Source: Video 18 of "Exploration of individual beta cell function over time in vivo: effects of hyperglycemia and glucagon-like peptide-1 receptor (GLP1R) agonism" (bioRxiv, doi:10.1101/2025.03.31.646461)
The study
The authors graft mouse pancreatic islets into the anterior chamber of the eye of host mice and image calcium in individual beta cells of the living, anaesthetised animal, under normal or metabolically stressed conditions and after a GLP1R agonist.

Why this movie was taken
It extends single-plane recordings to three dimensions. The donor islet (Ins1Cre:GCaMP6f) carries the calcium sensor GCaMP6f in beta cells (green, brighter when calcium rises). Magenta is most likely PA-mCherry, delivered by adenovirus and fluorescent in scattered cells used as position landmarks; the movie has no colour key. The host is a wild-type mouse on regular chow, about 21 weeks after grafting, day 8 of imaging. Left panel: after intraperitoneal vehicle (PBS). Right panel: after Exendin-4 (1 nmol/kg), described as the same islet. Confocal 3D views, one volume every 2 s, planes 10-15 µm apart; box axes in µm.

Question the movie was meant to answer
How does calcium activity across the whole islet compare after vehicle and after Exendin-4 in a chow-fed wild-type host?

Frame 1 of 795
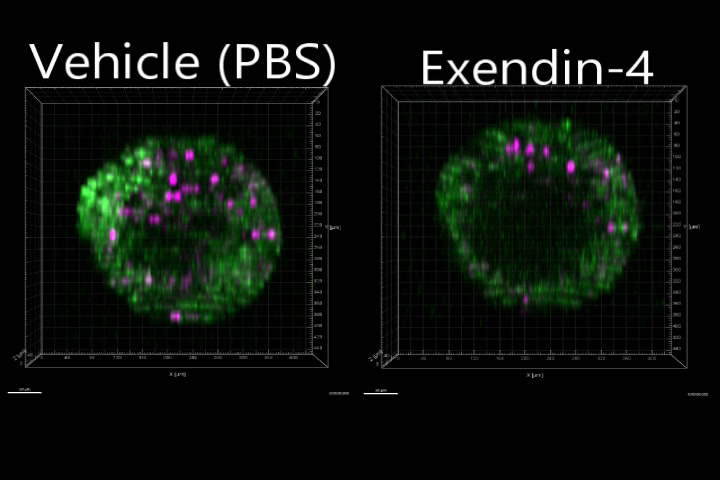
This engrafted islet, roughly 300 µm across, is a ball of mostly beta cells living in the host's eye, where blood vessels and nerves grow into such grafts. In a beta cell, glucose metabolism raises ATP, which closes KATP channels and depolarises the membrane; voltage-gated calcium channels then open, and the calcium that enters triggers insulin release. Gap junctions of connexin 36 pass depolarisation between neighbours, so in other islet studies calcium often rises as waves. Exendin-4 activates GLP1R, and the resulting cAMP strengthens calcium entry and secretion when glucose is permissive. The experiment asks how that changes activity across the whole islet, compared with vehicle.

At the start, the vehicle islet is active in only one region: a cluster of beta cells on one flank has high GCaMP6f signal, while most others are dim. This could be a wave beginning or ending, or a locally more excitable group; one volume cannot tell. After Exendin-4, the islet is dim nearly throughout, so it is probably between calcium rises, and this snapshot does not show that the drug suppresses activity. The dark centre, wider in this recording, may reflect light lost at depth rather than missing beta cells. Scattered cells, probably carrying PA-mCherry, serve as landmarks.

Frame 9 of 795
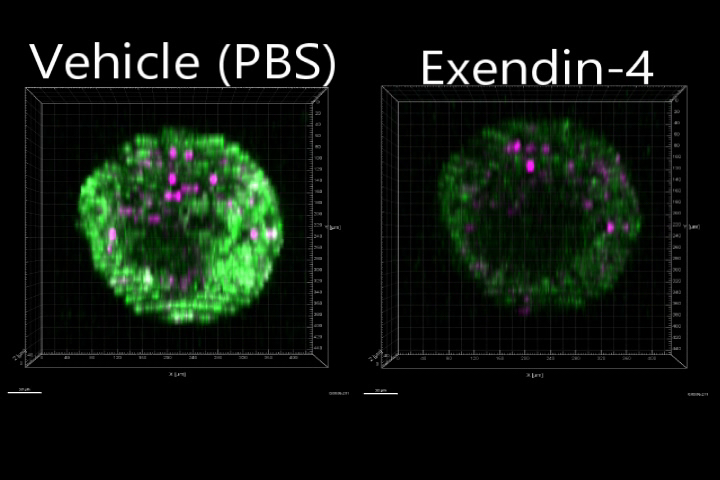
In the vehicle islet, calcium spreads from the initially active flank across nearly the whole islet within about 6 s by the movie's clock, which is two volumes. In the first 3 s GCaMP6f rises in the lower part of the same flank, over the upper pole and partly along the inner side opposite; the opposite outer rim and the lower pole fill in over the next 3 s. The first flank is then just past its peak but still high, so most visible beta cells are high together. This supports the reading of the first volume as the start of a wave rather than its end or a permanently local hotspot.

Crossing about 250 µm this quickly, roughly 40-80 µm/s, fits electrical spread through connexin 36 junctions, each depolarised cell pushing its neighbours to threshold; calcium waves in glucose-stimulated mouse pancreas slices travel at a median of 89 µm/s (PMC3855743). Diffusion of a secreted factor would be too slow, though a shared glucose or nerve input with regional delays remains possible.

The Exendin-4 islet stays dim, with no rise above its flicker. A few seconds cannot separate an interval between waves from lower activity.

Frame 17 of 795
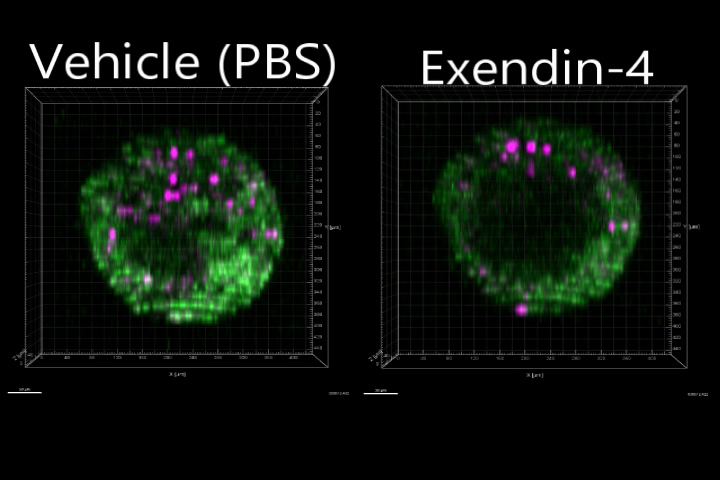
The vehicle islet is now coming down from its calcium wave, and its beta cells do not recover together. Within about 6 s by the movie's clock, GCaMP6f falls first along one flank and the neighbouring upper pole, while the opposite flank stays high. That flank's outer rim then fades, leaving its inner mass and the lower pole as the last active regions. The flank that dims first is probably the one that fired first, as expected if each region has a similar active period offset by wave delay. In such cells, repolarisation closes the calcium channels, and pumps then clear calcium into the ER and out of the cell.

After Exendin-4, beta cells along one side of the rim and toward the lower pole brighten in the latest volumes, possibly the start of a rise. However, the PA-mCherry landmarks change brightness too, so tissue movement between optical planes could contribute; the islet-wide response remains unresolved.

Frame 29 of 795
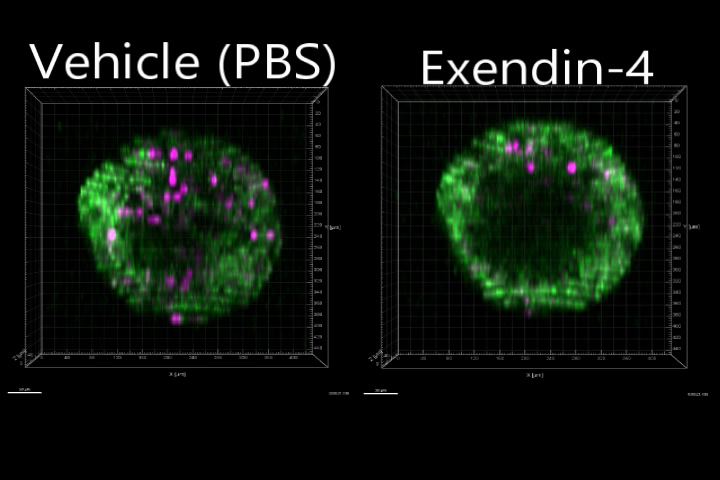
In the vehicle islet, the next calcium wave is starting on the flank that started the first, about 22 s earlier by the movie's clock. The previous wave first decays until the islet is mostly dim, with the opposite inner mass fading last; then GCaMP6f rises abruptly across the first flank alone, while the upper pole and the other beta cells stay near baseline. The repeated origin suggests that this region recovers or reaches threshold soonest, as a pacemaker-like region would, though local blood supply could also favour it.

After Exendin-4, the tentative rise becomes islet-wide. It begins along the lower pole and the side opposite the vehicle's leading flank, as the matching PA-mCherry positions show, then takes about 5 s to reach that flank and the upper pole, bringing most visible rim cells high together. Several regions can therefore start a wave. The landmarks do not brighten in parallel, so movement alone is an unlikely cause. The early dimness was probably an interval between rises, not suppression. One rise cannot show that GLP1R signalling improved coordination, and the centre remains uninformative.

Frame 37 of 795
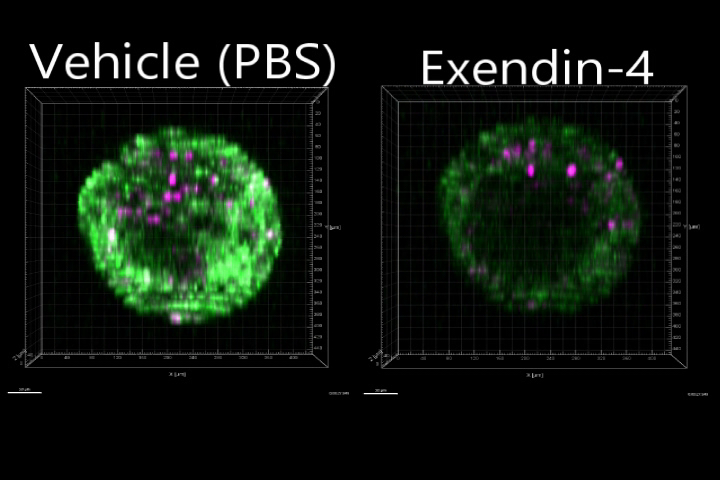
The second vehicle wave recruits nearly all visible beta cells within a single volume, about 3 s by the movie's clock, faster than the first. Only the leading flank was high before; now GCaMP6f signal is up together in the opposite inner mass, lower pole, upper rim and far outer rim, and stays high at the end. The origin is thus repeated, but the order beyond it is too fast to resolve. This favours an early-firing region driving neighbours, probably through connexin 36, though a regional difference in input could recur the same way.

After Exendin-4, the beta cells come out of their rise, which lasted about 10 s, much like a vehicle wave. Calcium falls first around most of the rim, including the far side and lower pole where it began, while the upper part of the vehicle's leading flank and the adjoining upper rim stay high for about 3 s longer. Several PA-mCherry landmarks remain bright, so lost light alone is unlikely. The islet is therefore cycling under both treatments. The opposite phases here reflect separate recordings, not a drug effect, and one Exendin-4 rise cannot establish its period.

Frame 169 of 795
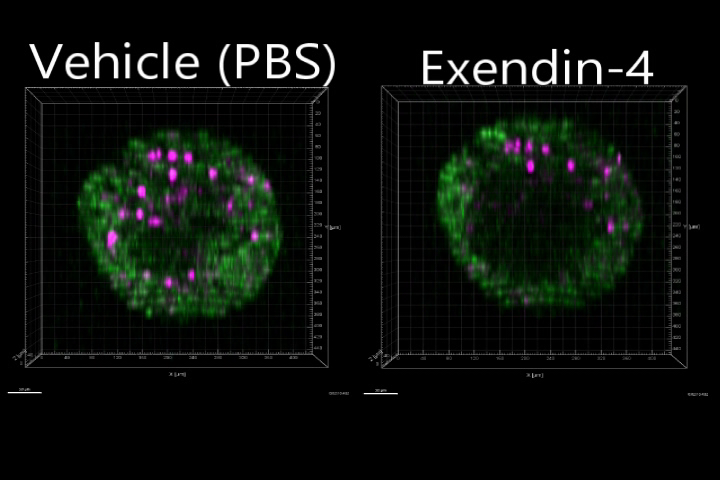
In the vehicle islet, the beta cells still fire as a wave with the same origin after about 100 s more by the movie's clock, with four waves in this stretch, 22-23 s apart. From a mostly dim islet, GCaMP6f rises first in the upper part of the usual leading flank, then within a volume across the far flank, lower pole and upper rim. Recovery is slower, with the far inner mass and lower pole staying high longest, and the islet is now back near baseline. This persistence fits a stable early-firing region coupled to its neighbours, though lasting regional differences in input remain possible.

After Exendin-4, the islet is mostly quiet. Three weak rises occur, the first two about 50 s apart, each lasting about 8 s: the first starts at the lower pole and lower far side, the next two on the vehicle's leading flank. The last recruits both flanks, then fades, leaving one flank and a patch of upper rim brightest. So activity here is sparser than under vehicle, perhaps because glucose or the drug's effect is not yet steady. More PA-mCherry landmarks come into view than before, so the sampled depth has shifted, and lower peaks do not establish weaker calcium entry.

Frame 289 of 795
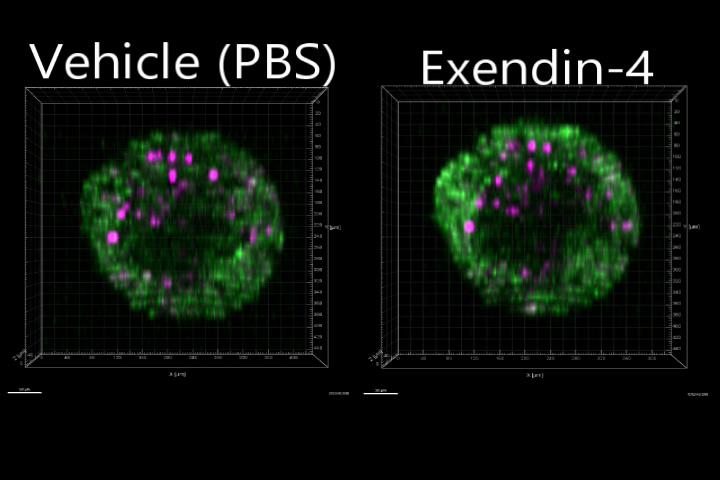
Calcium rises now last longer in the Exendin-4 recording than under vehicle. The vehicle islet keeps its cycle of 10-12 s waves. In one, near 2.7 min, the leading flank and lower pole fire and begin to dim about 6 s before the far flank joins, plain evidence of travel from that side; in the latest, recruitment is too fast to show an origin. The far inner mass again stays high latest, and most beta cells are back near baseline.

After Exendin-4, the islet leaves its sparse phase. Three rises, 28 s apart, grow stepwise in duration, about 13, 16 and 19 s, and calcium falls less completely before the last. They begin in different places: on both lower sides, at the lower pole, then on the vehicle's leading flank, whose landmarks match. At the end the starting flank and upper rim remain high while the lower far side is weaker. Similar PA-mCherry landmarks are visible in dim and bright phases, so movement alone does not explain these rises.

GLP1R-driven cAMP could prolong the active phase by sustaining depolarisation and calcium entry, but rising glucose could produce the same progression.

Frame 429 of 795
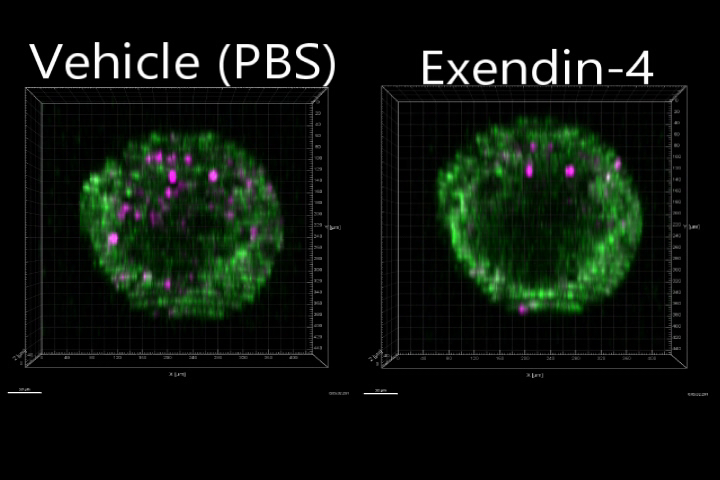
In the vehicle islet the beta cells still fire together, now about 27 s apart rather than 22-23 s, and the latest recovery runs in a different order. After a quiet interval, GCaMP6f rises on both flanks and at the lower pole within one volume, too fast to pick out an origin, and the far outer rim brightens further just afterward. The upper rim and far outer rim then fade, while the usual leading flank stays high longest, before the islet nears baseline. Recovery order is therefore not fixed by firing order, as I suggested earlier: repolarisation probably also depends on each region's own metabolism and KATP activity.

After Exendin-4, the islet makes its two strongest rises so far, each lasting 18-22 s and about 31 s apart. The graft then jolts sideways by about 60 µm for one volume, and settles with fewer PA-mCherry landmarks and a darker centre, so the sampled depth has probably shifted and amplitudes cannot be compared across the jolt. The next rise still lasts about 19 s; after roughly 10 s dim, another starts at the lower far side and lower pole, then takes both flanks. The GLP1R-stimulated islet still cycles rather than holding calcium high.

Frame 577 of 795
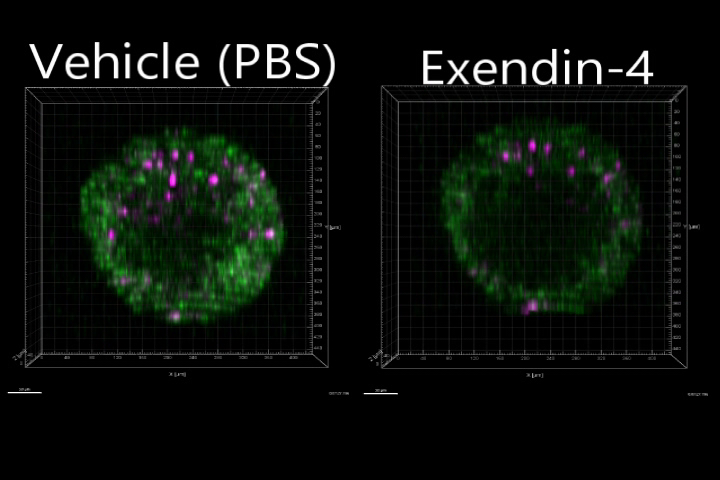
In the vehicle islet, the usual leading flank is again first to fire: it rises alone after at least 10 s of quiet, the whole visible islet joins within a few seconds, and the far flank and lower far mass fade last. The reversed recovery in the last interval was therefore a variation between cycles. The origin varies too, because the wave just before this one starts in the far upper rim and reaches the usual flank about 3 s later. Coupled beta cells whose KATP activity drifts slightly could behave this way, with one favoured region that neighbours sometimes beat to threshold.

After Exendin-4, the islet cycles about every 32 s. Two rises begin at the lower far side or lower pole, the next along the upper rim and adjoining flank, and the latest clearly on the vehicle's leading flank before recruiting the rim and lower pole. GLP1R activation therefore neither abolishes that early-firing region nor makes it the only one. Each rise lasts about 17-18 s, against 10-13 s under vehicle, consistent with cAMP prolonging calcium entry, although glucose may differ between recordings. The vehicle peak looks brighter, but PA-mCherry landmarks still shift, so this does not show weaker calcium entry.

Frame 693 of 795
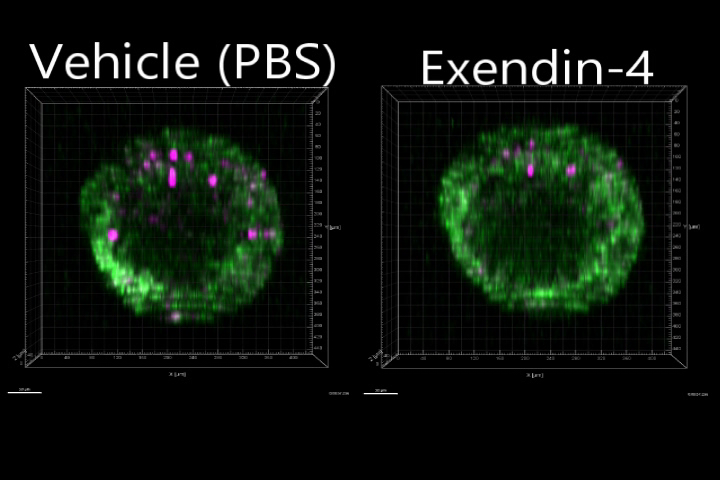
In the vehicle islet, the beta cells still alternate between quiet intervals and islet-wide calcium waves, but the usual flank no longer leads. One wave starts at the lower pole and lower part of that flank, the next is everywhere within one volume, and the latest rises first along the far flank and lower far mass, reaching the upper part of the usual flank and the upper pole about 3 s later. Recovery is incomplete: when the rest, including the far inner mass, returns toward baseline, the lower part of the usual flank stays high and is the only strongly active region at the end. Waves in isolated islets imaged in 3D also start at the periphery and often change origin between oscillations (PMC11820133), so threshold is probably a moving local contest.

After Exendin-4, all three rises start on the upper part of the vehicle's leading flank, with matching landmarks, then spread to the lower pole and rim; in the latest, the opposite flank joins about 5 s later. Active phases last roughly 14-20 s, and nearly the whole rim remains active at the end, while most of the vehicle islet has recovered. That again suggests a longer active phase, though different glucose levels could contribute.

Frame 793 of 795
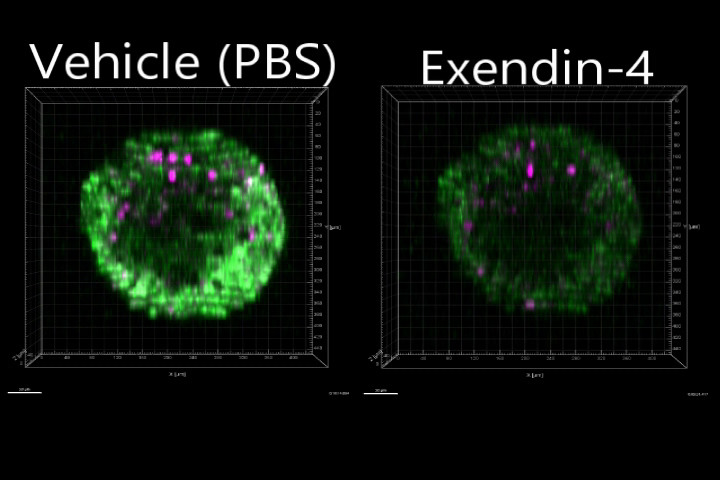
In the vehicle islet, the patch of lower flank still active from the last wave seeds the next: calcium climbs that flank for about 6 s while the rest stays dim, then crosses to the far flank, which remains high after the first flank has dimmed. The following wave also begins low on that flank. After at least 10 s of quiet, a final wave appears almost everywhere in one volume, but the usual leading flank is already near its peak while the upper rim and far flank are still climbing. GCaMP6f then falls first on that flank and the upper rim, leaving the lower far mass and lower pole active. First-to-fire, first-to-recover fits a wave passing through similar bursts in coupled cells, and the favoured flank has regained its lead.

After Exendin-4, the rim recovers, then makes one more islet-wide rise, again from that flank, and dims. From about 9.5 min its landmarks and cell texture no longer change, so that recording has ended on a held image. This is no evidence of suppression. The movie shows islet-wide cycling under both treatments and probably longer active phases after Exendin-4, from one islet and with glucose not shown here.

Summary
In this engrafted islet, glucose metabolism probably closes KATP channels and depolarises the beta cells. Calcium enters through voltage-gated channels, and connexin 36 junctions probably carry depolarisation between neighbours. GCaMP6f reports the calcium rises, not insulin release.

After vehicle, the islet fires 24 waves in about 10 min by the movie's clock (one volume every 3.1 s). Each recruits nearly the whole visible islet, usually within 3-6 s, and lasts about 11 s at half height. About 18 reach half height first on the same flank; three start elsewhere (near frames 517, 593 and 669), and the rest are too fast to place.

After Exendin-4, the islet makes 18 rises in about 9.5 min. The first four, over about 2.3 min, are sparse and brief (8-10 s). Later ones recur every 28-36 s and mostly last 16-20 s. The panel is a held image after about frame 737, so its end shows neither recovery nor suppression.

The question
The movie answers this partly. Beta cells show islet-wide, recurring calcium rises after both treatments, so Exendin-4 neither starts cycling nor locks calcium high. From frame 190 on, active phases are longer after Exendin-4 but slightly less frequent, and the islet is active for about 57% of the time, against 38% under vehicle over the same stretch; before that it is less active than vehicle. This is consistent with cAMP prolonging calcium entry once the response builds. The mechanism is open: in the paper's single-plane pair (video 14), Exendin-4 also raises the active fraction, but through more frequent rises of about the same length, and in mouse slices exendin-4 acts mainly on frequency and adds little to already active cells (PMC10826511). Amplitudes cannot be compared, because the sampled depth shifts, most clearly after the jolt at frame 381. Central cells are poorly resolved. With one islet and no glucose readings, a drug effect is not established.

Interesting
First, the vehicle cycle slows, from 21-23 s during the first 3 min to about 25-32 s afterwards, while active phases lengthen slightly. Drifting glucose, anaesthesia or beta cell metabolism could cause this. I am fairly sure of the slowing, not its cause. Glucokinase activation lengthens both period and active phase in isolated islets (PMC11820133), so a glucose difference could also mimic the Exendin-4 pattern. A glucose clamp with steady anaesthesia and vehicle recordings of equal length would test it.

Second, the early-firing region is favoured but replaceable, and it is shared between recordings: the landmarks match, and the last six Exendin-4 rises (frames 509-725) start on or next to the vehicle's leading flank, although several earlier ones start at the lower far side. Confidence is good for the flank, low for a drug effect on its stability. Faster volumes, registered cells and local silencing of the leaders would test it.

Third, recovery is partly independent of firing order. The far inner mass usually stays high longest, but the leading flank does around frame 425, and its lower part stays active near frame 693 and seeds the next wave. Local KATP activity or calcium clearance could set burst duration. Confidence is moderate; imaging ATP/ADP alongside calcium, with a low dose of a KATP opener, would help.

